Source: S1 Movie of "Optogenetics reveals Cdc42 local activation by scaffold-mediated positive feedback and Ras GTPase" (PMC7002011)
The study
The authors use genetics and optogenetics in the rod-shaped fission yeast Schizosaccharomyces pombe to ask how the small GTPase Cdc42, a regulator of polarized growth, is activated locally. Two exchange factors (GEFs), Scd1 and Gef1, activate Cdc42; cells need at least one of them to live. Scd2 is a scaffold protein that binds Scd1, and Ras1 is a small GTPase that also binds Scd1.

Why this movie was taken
It is part of the genetic description of live double-mutant cells lacking both Scd2 and Ras1 (scd2Δ ras1Δ), which still have Gef1. Left: CRIB-GFP (green), a probe that binds active, GTP-bound Cdc42. Middle: Gef1-tdTomato (magenta), the GEF Gef1. Right: the two merged. Spinning disk confocal fluorescence. The printed clock runs from 00:00 to 02:00 h:min over 41 frames, so about 3 min apart if evenly spaced. The caption gives a 2 µm scale bar.

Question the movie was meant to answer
In cells lacking Scd2 and Ras1, where are active Cdc42 and Gef1 found over time, and how do their distributions compare?

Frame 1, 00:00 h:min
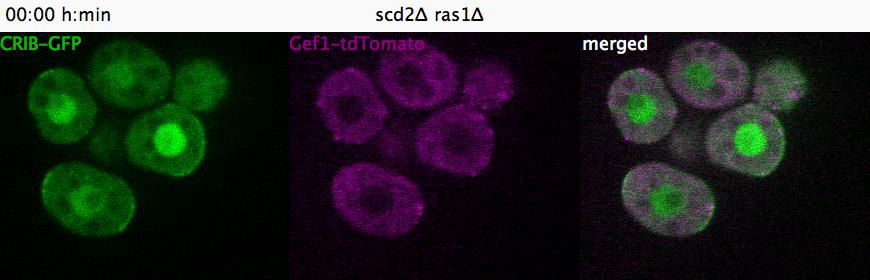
Fission yeast normally grows as a rod because Cdc42-GTP is confined to patches at the cell poles, where it directs actin cable assembly and exocytosis. In wild type, the scaffold Scd2 is thought to link active Cdc42, through its effector kinase Pak1, to the GEF Scd1, so that active Cdc42 recruits more of its own activator, while Ras1 also promotes Scd1 function. With both Scd2 and Ras1 gone, Scd1 probably contributes little, and Gef1 should be the main activator keeping these cells alive. The movie asks whether Gef1 alone can build and hold a Cdc42 zone.

At the start, the cells have largely lost their rod shape and are round to ovoid, which indicates that past growth was poorly focused. Active Cdc42 is still not uniform: CRIB forms faint, broad arcs on parts of the cortex, seen at both ends of the lowest cell and on one side of its neighbour. The strong nuclear CRIB is a known pool of this probe and does not report Cdc42 activity at the membrane. Gef1 is mostly cytosolic and excluded from nuclei, with a few small cortical dots, some near the CRIB arcs. One frame cannot show whether these sites persist or move.

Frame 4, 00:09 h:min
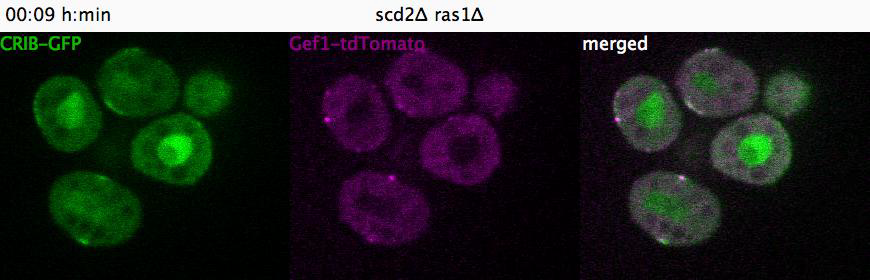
The lowest cell is entering mitosis and moving its active Cdc42 from its ends to its sides. CRIB leaves the two end arcs for a compact site on one long side by 00:06, when the nucleus is still roughly round, and by 00:09 another site stands out on the opposite side. By then the nuclear CRIB pool has dimmed and stretched along the cell's long axis to about twice its width, matched by a stretched Gef1-free area. Two opposed sites beside a lengthening nucleus are what an early division site would show in cross-section. The nearest rounded neighbour, with a round nucleus, shows real wandering: its CRIB arc shifts around the cortex and then weakens. Gef1 alone is therefore probably enough to start Cdc42 activation. Loss of Scd2 alone may not explain the wandering, because scd2Δ cells in another movie of this study are rod-shaped and hold a strong CRIB cap at one pole; losing Ras1 as well probably matters.

Gef1 also gathers in short-lived cortical dots, which only partly match CRIB. On the lowest cell's flank the Gef1 dot coincides with CRIB and brightens as CRIB weakens; in the uppermost cell a dot precedes a CRIB arc at about the same place; the leftmost cell has a bright dot with little CRIB. At 3 min sampling, no consistent order emerges, and some sites may simply leave the focal plane.

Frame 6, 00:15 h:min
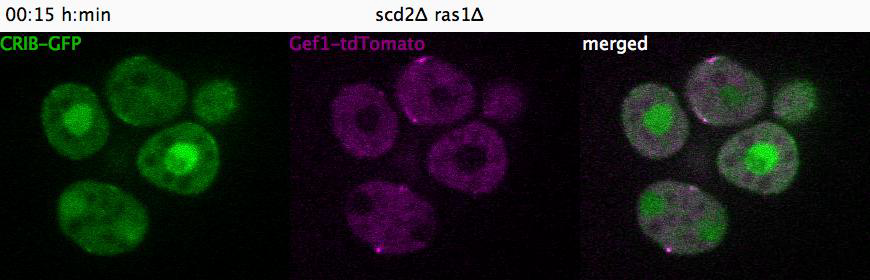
The lowest cell completes nuclear division: its already stretched nuclear CRIB pool reaches its longest, about four times its width, at 00:12, and separates into two nuclei by 00:15, matched by two Gef1-free areas. The Gef1 dots on its opposite flanks lie midway between these nuclei, across the axis of division, as expected for a division ring cut in cross-section. Gef1 is known to reach the ring before Scd1 and to promote timely constriction (PMC8228308), though no ring marker is present here.

The uppermost cell may be following the same path. Active Cdc42 marks two opposed sites on its cortex at 00:12, and both lose CRIB by 00:15 while Gef1 remains. Its Gef1-free nucleus is still single and round, but it shifts within the cell and its CRIB pool has faded since the start, so these sites could be an early division site or passing polarity zones. On the dividing cell's lower flank, too, Gef1 strengthens as CRIB fades. Gef1 presence thus does not predict CRIB strength; local inactivation could explain this, but so could focus shifts.

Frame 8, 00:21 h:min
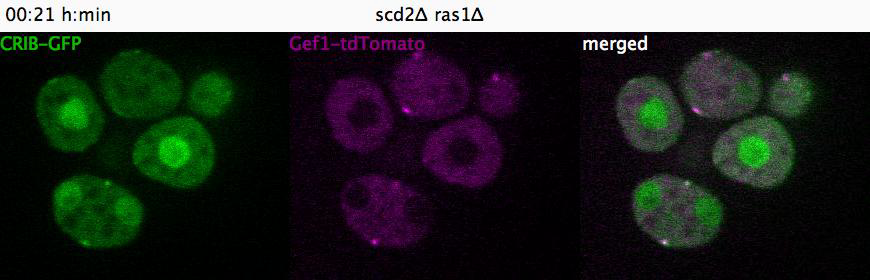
The dividing cell holds its active Cdc42 at the same two opposed flank positions, midway between its nuclei, which supports a division site anchoring these zones. Their strength still varies: on the lower flank, CRIB flares into an arc at 00:18 while Gef1 is weak, then both overlap in a compact dot at 00:21. The opposite flank has strong Gef1 at 00:18, then mainly a small CRIB dot. Its daughter nuclei are now more distinct, probably as they re-form and import CRIB.

In the uppermost cell, Gef1 strength shifts from the top site at 00:18 to the lower one at 00:21, with little CRIB at either. Competition for a limited Gef1 pool could explain this, as could focus. Its nucleus has now disappeared from view in both markers, so it has either left the focal plane or is dividing. In the small cell, CRIB brightens first and Gef1 afterwards, so the order of appearance remains inconsistent. The two remaining cells show no strong cortical zone.

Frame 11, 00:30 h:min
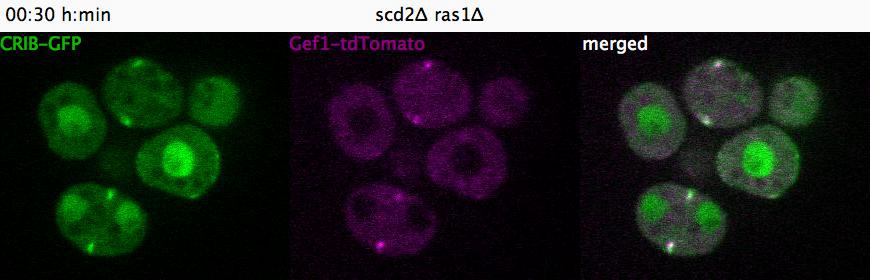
The dividing cell is consolidating its division-site zones: CRIB and Gef1 now coincide at both flank positions, and CRIB brightens steadily from 00:24 to 00:30. The CRIB signals also lengthen inward from the cell edge between the two nuclei, which probably reflects early septum ingrowth, though no ring or wall marker confirms it. In other work, Gef1 activates Cdc42 at the ring and promotes timely constriction.

The uppermost cell loses most cortical Gef1 at 00:24, then regains Gef1 with CRIB at the lower site by 00:27 and at both earlier sites by 00:30. Their return to the same opposed positions suggests a division site here too, although its nuclei are not clear. Both sites strengthening together weakens my competition idea.

The neighbour with a single nucleus shows the contrast: CRIB marks its narrow end at 00:27, then is gone by 00:30, when a faint arc appears elsewhere, with no distinct Gef1 focus at either. Its active Cdc42 zones remain transient, and Gef1 there may be too sparse to detect.

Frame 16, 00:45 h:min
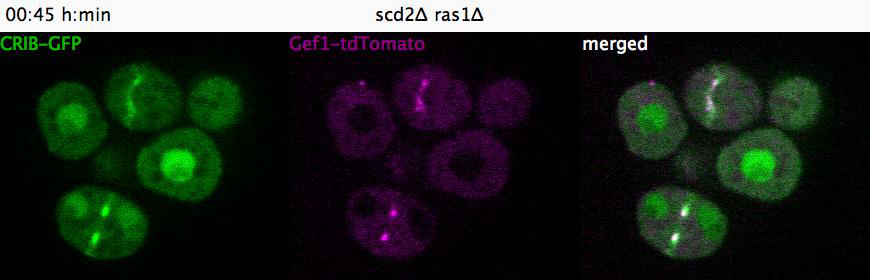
The dividing cell is now closing its division site: the paired Gef1 foci move inward from opposite flanks between the two nuclei, and the gap between them halves between 00:30 and 00:45. CRIB first lengthens into bars reaching in from the cell edge (00:36-00:39), then is brightest near the inner ends, close to Gef1. Active Cdc42 therefore follows the advancing edge, as expected if Gef1 travels with a constricting ring while septum forms behind it. This strengthens the septum reading, still without a ring or wall marker.

In the uppermost cell, both markers already stretch from the two earlier sites toward each other at 00:33. By 00:39 CRIB and Gef1 together form one curved band linking the sites, and Gef1 is strongest along it at 00:42-00:45. This supports a division site, probably a tilted ring of which the focal plane now catches the arc, rather than two separate cuts.

Non-dividing cells show only faint cortical CRIB and fleeting Gef1 dots, such as the leftmost cell's at 00:45, with no matching strong CRIB. Strong, lasting overlap of Gef1 and active Cdc42 is thus seen only where cells divide.

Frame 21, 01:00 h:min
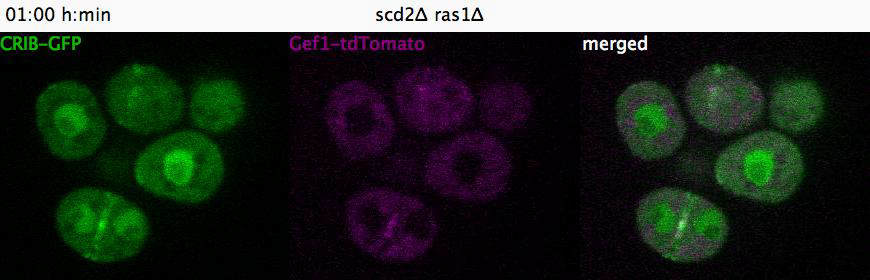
The dividing cell finishes closing its division site, then winds down Cdc42 activation there. Its two Gef1 foci move closer and merge into one short central bar by 00:54, as expected when a constricting ring closes. CRIB fills the gap too, spanning nearly the full width between the nuclei, and both then dim by 01:00, with CRIB strongest at the centre. The daughters have not visibly separated.

CRIB reaches farther along the division plane than Gef1. In the uppermost cell, the Gef1 band shortens to a weaker central segment at 00:48-00:51, consistent with its tilted ring closing too, and is lost in the cytosol by 00:54. CRIB is still strong there at 00:54 and fades over 00:57-01:00. Active Cdc42 may briefly outlast Gef1 because GAPs inactivate it slowly, or residual Scd1 may contribute; focus drift and the weakening Gef1 signal are also possible. The first dividing cell shows no such lag, since Gef1 and CRIB dim together.

The single-nucleus neighbour keeps a faint CRIB cap at its narrow end, then forms a sharp arc on the opposite side at 00:57, gone by 01:00, with no matching Gef1 focus. Its zones wander, yet it has lengthened by about 8% since the start without widening, so its growth still has a preferred axis. In other work, cells lacking Scd1 also grow in a polarized way without detectable CRIB at their tips (PMC6080602).

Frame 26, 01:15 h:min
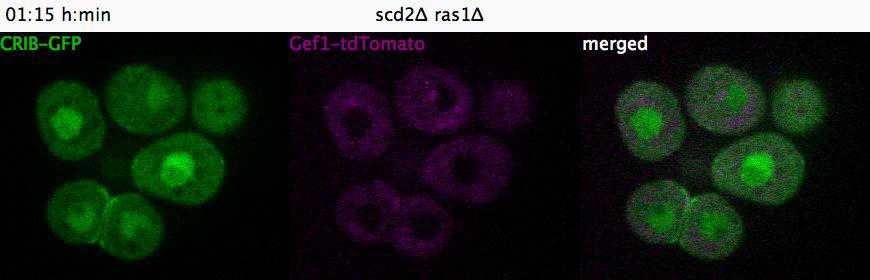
The dividing cell has now separated into two daughters, which confirms the septum reading. Its CRIB and Gef1 bar is nearly gone by 01:06, leaving small CRIB spots where the division plane meets the cell surface at 01:06-01:09. Between 01:09 and 01:12 a cleft opens abruptly and the facing ends round up. In other work, glucanases digest the septum and surrounding wall, and turgor pushes the new ends outward. The rim CRIB spots could mark secretion supporting this, but no cargo is labelled.

By 01:15, active Cdc42 reappears along both new faces, strongest near the cleft edges, with at most a faint Gef1 increase. These faces therefore keep or regain Cdc42 activity without a comparable Gef1 focus; sparse Gef1 or residual Scd1 could supply it.

The uppermost cell shows one off-centre nucleus from 01:09 but no open cleft, so its suspected tilted division remains unconfirmed. The single-nucleus neighbour forms no strong, lasting zone.

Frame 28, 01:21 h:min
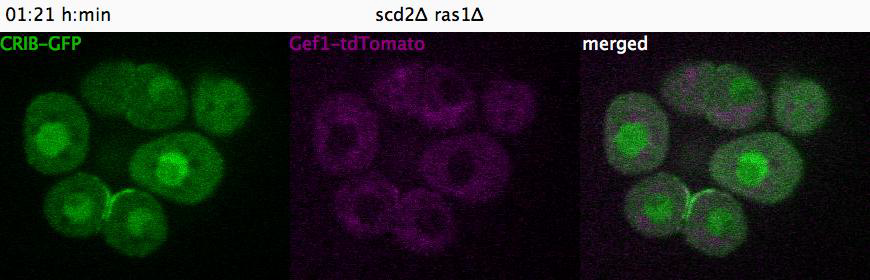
The uppermost cell separates, confirming the suspected tilted division: it is still one rounded outline at 01:18, but two bulging daughters with a notch between them at 01:21. Only one has a clear nucleus in focus, as a tilted division would explain. The abrupt opening resembles the first pair's, consistent with turgor pushing on a weakened septum, and the leftmost cell shifts outward, probably pushed by the expanding pair. Apart from a faint CRIB spot at the notch, no strong Cdc42 zone marks their new faces. Gef1 there forms diffuse patches, not sharp cortical foci.

The earlier daughters instead build up active Cdc42 at their junction. CRIB concentrates toward one side of the cleft by 01:18, then by 01:21 spreads as an arc onto the exposed cortex of one daughter. The division site may thus bias where polarity restarts, though this could still be separation-related activity. Gef1 shows at most a faint rim nearby, so the mismatch persists.

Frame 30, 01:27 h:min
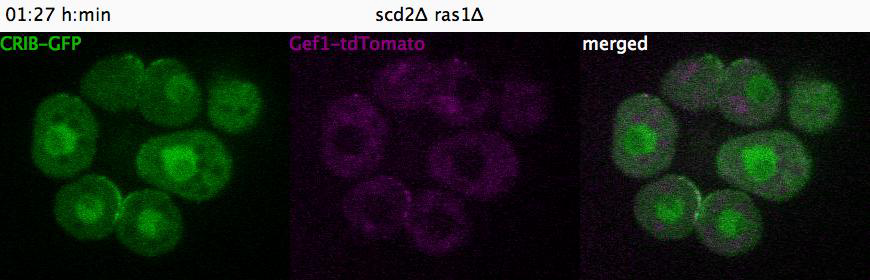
Each separated daughter is now regulating Cdc42 on its own, and the zones beside the old division site remain restless. In the first pair, one daughter's exposed CRIB arc draws back toward the cleft by 01:24 and weakens by 01:27, while its sister's arc lengthens up its own new face. Because these are separate cells, this is one zone fading as another extends, not a single zone crossing over.

Gef1 now partly follows: a thin Gef1 line edges the cleft at 01:24, and small Gef1 dots lie along the sister's CRIB arc at 01:27. This softens my earlier mismatch; Gef1 may sustain these zones at levels close to detection.

The later-dividing pair repeats the pattern: by 01:27, CRIB arcs flank the notch on both daughters, supporting reactivation near new ends. Their brighter Gef1 patches lie elsewhere, mostly inside the cell outlines, so they probably do not mark active cortical sites. Continued septum remodelling could also explain the CRIB arcs.

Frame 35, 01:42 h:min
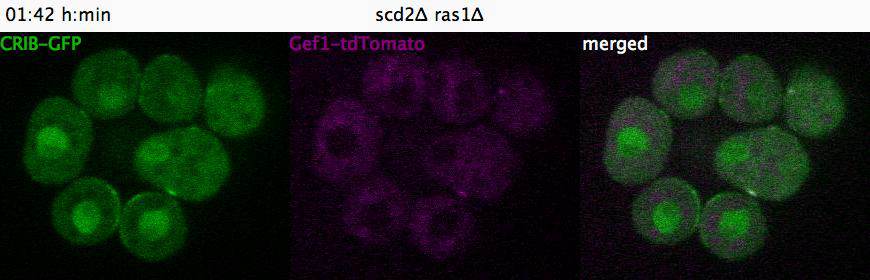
The single-nucleus cell, whose active Cdc42 has wandered so far, has entered division and moves it to a division site. It enters nearly a fifth longer than at the start and no wider, so it has grown along one axis despite weak zones. At 01:33 CRIB still caps its narrow end and begins to mark one flank; at 01:36 it marks two opposed flanks. The nucleus stretches along the long axis at 01:39, and by 01:42 a smaller nucleus sits toward the narrow end; its sister is probably out of focus. Cdc42 activity thus reaches the flanks before the nucleus visibly elongates, repeating the order seen in the first dividing cell. By 01:42 one flank carries a compact CRIB spot with a small Gef1 dot, while the other has faded, so the site is not yet balanced.

In the small cell, Gef1 also accompanies active Cdc42: Gef1 dots lie along its CRIB-marked cortex at 01:33 and 01:39, and one coincides with CRIB at 01:42. No nucleus is in its focal plane, so whether these are polarity zones or an early division site cannot be told. The first daughters still alternate weak arcs near their junction, without a matching strong Gef1 focus.

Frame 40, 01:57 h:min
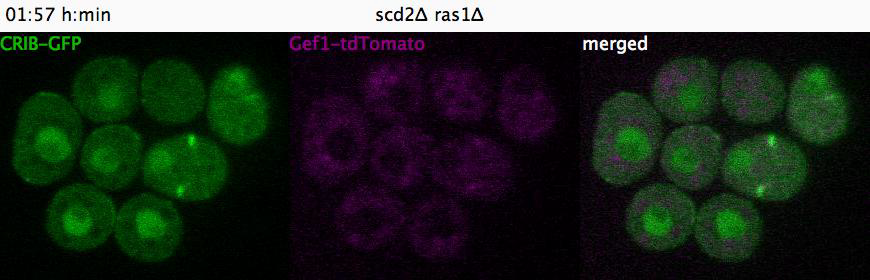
The single-nucleus cell now completes a balanced division site. A second nucleus comes into view at its wide end at 01:48, confirming nuclear division, while active Cdc42 holds at its first flank and reappears weakly opposite. CRIB is clear on both flanks by 01:51 and strong by 01:54-01:57, slightly inside the cell edge, which probably marks early ring or septum ingrowth. Gef1 visits these sites less steadily: it makes a dot at the first flank until 01:45, is indistinguishable from cytosol at both flanks at 01:51, appears at the other flank at 01:54, and lies weakly at both at 01:57. Active Cdc42 is thus sustained with little detectable Gef1 for a few minutes, although bleaching, which has roughly halved the Gef1 signal since the start, may hide some.

The small cell also appears to be dividing: its CRIB focus at 01:45-01:48 lies on one flank, a short CRIB bar with Gef1 appears opposite by 01:51 and is bright at 01:54, and a nucleus comes into focus beyond it by 01:54-01:57. Its apparent lengthening is probably partly a tilted half coming into focus. Its earlier overlap of Gef1 and CRIB may therefore have been at a division site.

A nucleated cell comes into the central gap at 01:48 as the leftmost cell shifts outward. A faint out-of-focus body lay there earlier, so it is probably a cell, perhaps a newly freed daughter, pushed in from another plane. It forms no strong cortical zone.

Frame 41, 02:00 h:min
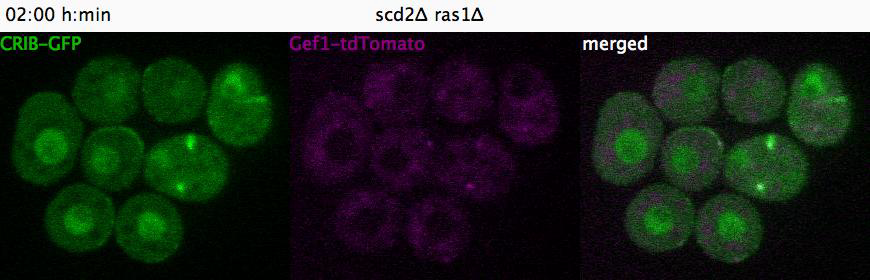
The dividing cell keeps both active Cdc42 foci through the last frame. One flank's CRIB reaches slightly farther inward with weak Gef1 beside it, while a sharp Gef1 dot sits at the compact focus on the other. Gef1 was weak at both flanks at 01:57, so its strength changes from frame to frame while CRIB stays high; it may visit the site intermittently or drift out of focus. The small cell's division now looks clearer: CRIB forms a line inward from one side, just below a nucleus that also shows as a Gef1-free area.

The rounded cell in the central gap is a useful counterexample: a faint CRIB spot on its cortex at 01:57 spreads into an arc at 02:00 with a small Gef1 dot at its edge, facing the dividing cell. Gef1 can thus meet active Cdc42 away from a visible division site, though whether the zone lasts is unknown.

Overall, these cells still activate Cdc42 locally, probably through Gef1, but Gef1 foci match CRIB only partly. Strong zones persist best at division sites. Elsewhere they stay weak and shift, consistent with the rounded shapes, although the cell now dividing had lengthened along one axis beforehand, so polarized growth is weakened rather than lost.

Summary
In these cells, Gef1 is probably the main activator of Cdc42. Without the Scd2 scaffold and Ras1, active Cdc42 still forms local cortical zones, but between divisions they are mostly weak and shifting, consistent with the rounded shapes. Polarized growth is not lost: one cell lengthens by nearly a fifth in 90 min without widening. At 00:00, CRIB forms faint arcs while Gef1 is mainly cytosolic with a few cortical dots.

Division stabilises these zones. The lowest cell moves CRIB from its ends to opposite flanks by 00:06-00:09 as its nucleus begins to stretch, and separates its nuclei by 00:15. CRIB and Gef1 foci between them move inward by 00:45, merge by about 00:54, and dim by 01:00. The daughters part between 01:09 and 01:12, and active Cdc42 returns at their new faces by 01:15. The uppermost cell forms a CRIB and Gef1 band at 00:39-00:42 and separates by 01:21. The single-nucleus neighbour then shifts CRIB to its flanks at 01:33-01:36, and its nucleus elongates at 01:39. It holds two strong CRIB foci at 01:54-02:00, while the small cell forms a CRIB line across its body.

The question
The movie answers this partly. Active Cdc42 lies in changing cortical arcs and, more durably, at division sites. Gef1 is mostly cytosolic and nucleus-excluded, with small cortical dots that come and go. The two coincide best during division (00:21, 00:30-00:51), although CRIB extends farther along the division plane. Elsewhere they match only sometimes: CRIB arcs form with little Gef1 (01:15), faint Gef1 lines the daughters' junction (01:24-01:27), and a dot meets an arc on a rounded cell at 02:00. Even at a division site, CRIB can stay high while Gef1 is undetectable (01:51). A Gef1 signal that roughly halves by bleaching, one focal plane and 3 min sampling leave the order of arrival unresolved. The movie has no wild type or Gef1-deficient comparison, so it cannot attribute the instability or the activation. In another movie of the study, scd2Δ cells that keep Ras1 are rod-shaped with a strong polar CRIB cap, so losing Scd2 alone is probably not sufficient.

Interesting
1. Active Cdc42 briefly outlasts Gef1 in the uppermost cell's division band (Gef1 shortened by 00:48-00:51 and gone by 00:54, CRIB strong at 00:54 and fading to 01:00). Slow inactivation by GAPs or residual Scd1 could explain this. Confidence is low, because focus drifts, Gef1 bleaches, and the first dividing cell shows no lag. Z-stacks with tagged Scd1, and with GAP deletions, would test it.

2. Active Cdc42 reappears beside the old division site after separation (01:15-01:27), without an equally strong Gef1 focus. A division landmark may bias where polarity restarts, or septum remodelling may continue. The reappearance is clear in the first pair; its cause is uncertain. Imaging secretory cargo and a wall marker, and delaying septum digestion, could separate these.

3. CRIB marks the flanks before the nucleus visibly elongates in two cells (00:06 before 00:09, and 01:33-01:36 before 01:39). Mitotic entry may redirect Cdc42 early. Confidence is moderate, since the lead is only one or two frames and polarity wanders here anyway. Ring and spindle-pole markers at faster sampling, across many cells, would establish timing.

